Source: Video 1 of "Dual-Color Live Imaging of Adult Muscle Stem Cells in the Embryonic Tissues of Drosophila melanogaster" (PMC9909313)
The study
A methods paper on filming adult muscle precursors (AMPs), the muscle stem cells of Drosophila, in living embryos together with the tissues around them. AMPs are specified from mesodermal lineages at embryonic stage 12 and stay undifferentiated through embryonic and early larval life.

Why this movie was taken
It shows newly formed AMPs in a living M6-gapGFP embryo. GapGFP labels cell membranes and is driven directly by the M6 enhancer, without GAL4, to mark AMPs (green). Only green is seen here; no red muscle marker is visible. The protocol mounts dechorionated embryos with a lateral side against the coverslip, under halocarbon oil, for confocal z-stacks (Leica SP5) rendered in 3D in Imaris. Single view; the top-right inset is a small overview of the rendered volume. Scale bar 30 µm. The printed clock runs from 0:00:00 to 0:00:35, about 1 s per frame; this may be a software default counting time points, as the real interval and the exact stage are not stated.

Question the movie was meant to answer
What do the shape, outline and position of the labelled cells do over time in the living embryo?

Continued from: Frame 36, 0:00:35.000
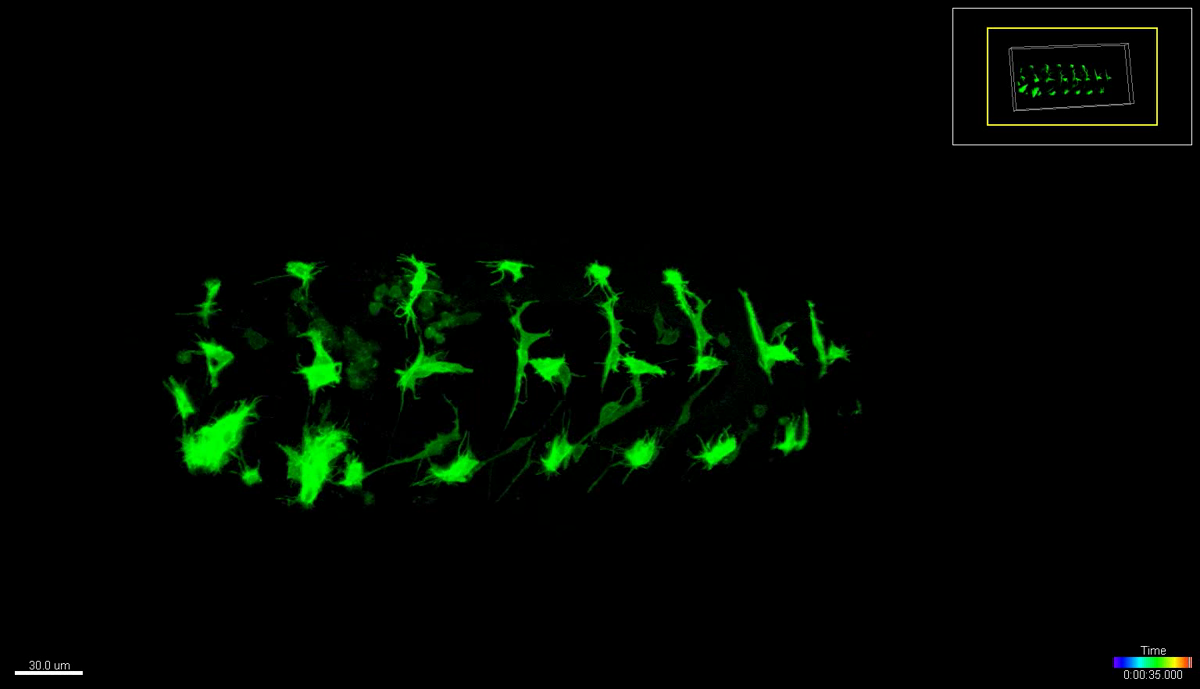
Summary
AMPs are Notch-maintained mesodermal cells set aside from muscle differentiation. M6-gapGFP outlines their membranes, showing them as anchored but restless cells. At 0:00 they already form a segmental pattern of dorsal, lateral and ventral groups, with large ventral thoracic clusters. Many are elongated and linked; elsewhere stage-12 AMPs are spherical and separate (PMC4749548), so this embryo is probably somewhat older. Filopodia, probably actin-driven, then extend and retract throughout.

In the first segment behind the thoracic clusters, the dorsal-lateral link breaks by 0:07, reforms around 0:11, is thickest near 0:14 and thins to a thread by 0:21. The dorsal cell's thick ventral arm still lacks a clear join at 0:35. The next segment's link holds until about 0:11 and is lost from 0:15; the third segment's link breaks and reforms. The posterior thoracic dorsal AMP alternates between reaching along the body axis and ventrally (0:16–0:35). Some links persist, such as the spindle cell's ventral tether; others last one time point.

Thoracic groups shift roughly 45–54 µm headward overall and tail groups 10 µm or less, with segmental order kept. Head groups fade, probably by leaving the imaged volume. I saw no clear division or fusion. The clock probably counts time points, so rates are unknown. An earlier film of this line took one stack per minute for 35 min (PMC4749548); a similar interval here is only a guess.

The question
The movie answers this partly. Outline and shape are answered clearly: AMPs constantly remodel filopodia and processes while remaining discrete cells (compare 0:00, 0:07, 0:16 and 0:35). Some lateral AMPs in the more posterior segments keep a steadier, L-shaped arrangement with their neighbours.

Position is answered only in relative terms. AMPs keep their segmental order, and no bright AMP visibly leaves its group, but the whole pattern shifts and lengthens (0:00 versus 0:35). The graded, uneven lengthening favours tissue movement over drift or tilt of the whole embryo, but slow migration cannot be fully excluded in a single projected view. Contact partners, protrusion speeds and the fate of the fading cells remain unanswered, because other tissues are unlabelled and the true interval is unknown. In stage-15 embryos of this line, small filopodia contact specific muscles and long processes follow peripheral nerves (PMC4749548), so both are likely partners here.

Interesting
1. Dim, oblique spindle cells recur between lateral and ventral groups in several consecutive abdominal segments, from 0:00 to 0:35. This regularity favours a mesodermal lineage, perhaps AMPs or siblings with weaker M6 activity, or cells lying along a segmental nerve, over macrophages. In the third abdominal segment a rounded dim cell comes to lie along the spindle by 0:14, yet both outlines remain visible, so this is close apposition and not visible fusion. Moderately sure. Test with Twist, a Notch reporter, founder, glial, nerve and macrophage markers.

2. The rounded, dim cells near the dorsal thorax lie just ventral to the posterior thoracic dorsal AMP at 0:00 but surround the first abdominal one by 0:35. They stay nearly in place, moving about 7 µm tailward between 0:08 and 0:23 while that thoracic AMP moves about 22 µm headward. They probably belong to another layer, perhaps a deeper one, or are mobile, perhaps macrophages carrying GFP debris. The relative shift is fairly sure; identity is not. Test with macrophage and cell-death markers in the original z-stacks.

3. The AMP pattern lengthens by about 20% from the posterior thorax backward: 22% in the dorsal row (to the fourth abdominal group), 18% in the lateral and 24% in the ventral row. It is uneven: some dorsal gaps grow by about 30% or more, others by about 10%, and the gap between the two thoracic dorsal AMPs stays the same. This argues against simple tilting. Morphogenesis, perhaps head involution, may carry AMPs passively. The lengthening is fairly sure; its cause is not. Test by tracking AMPs in 3D against epidermal and muscle markers.

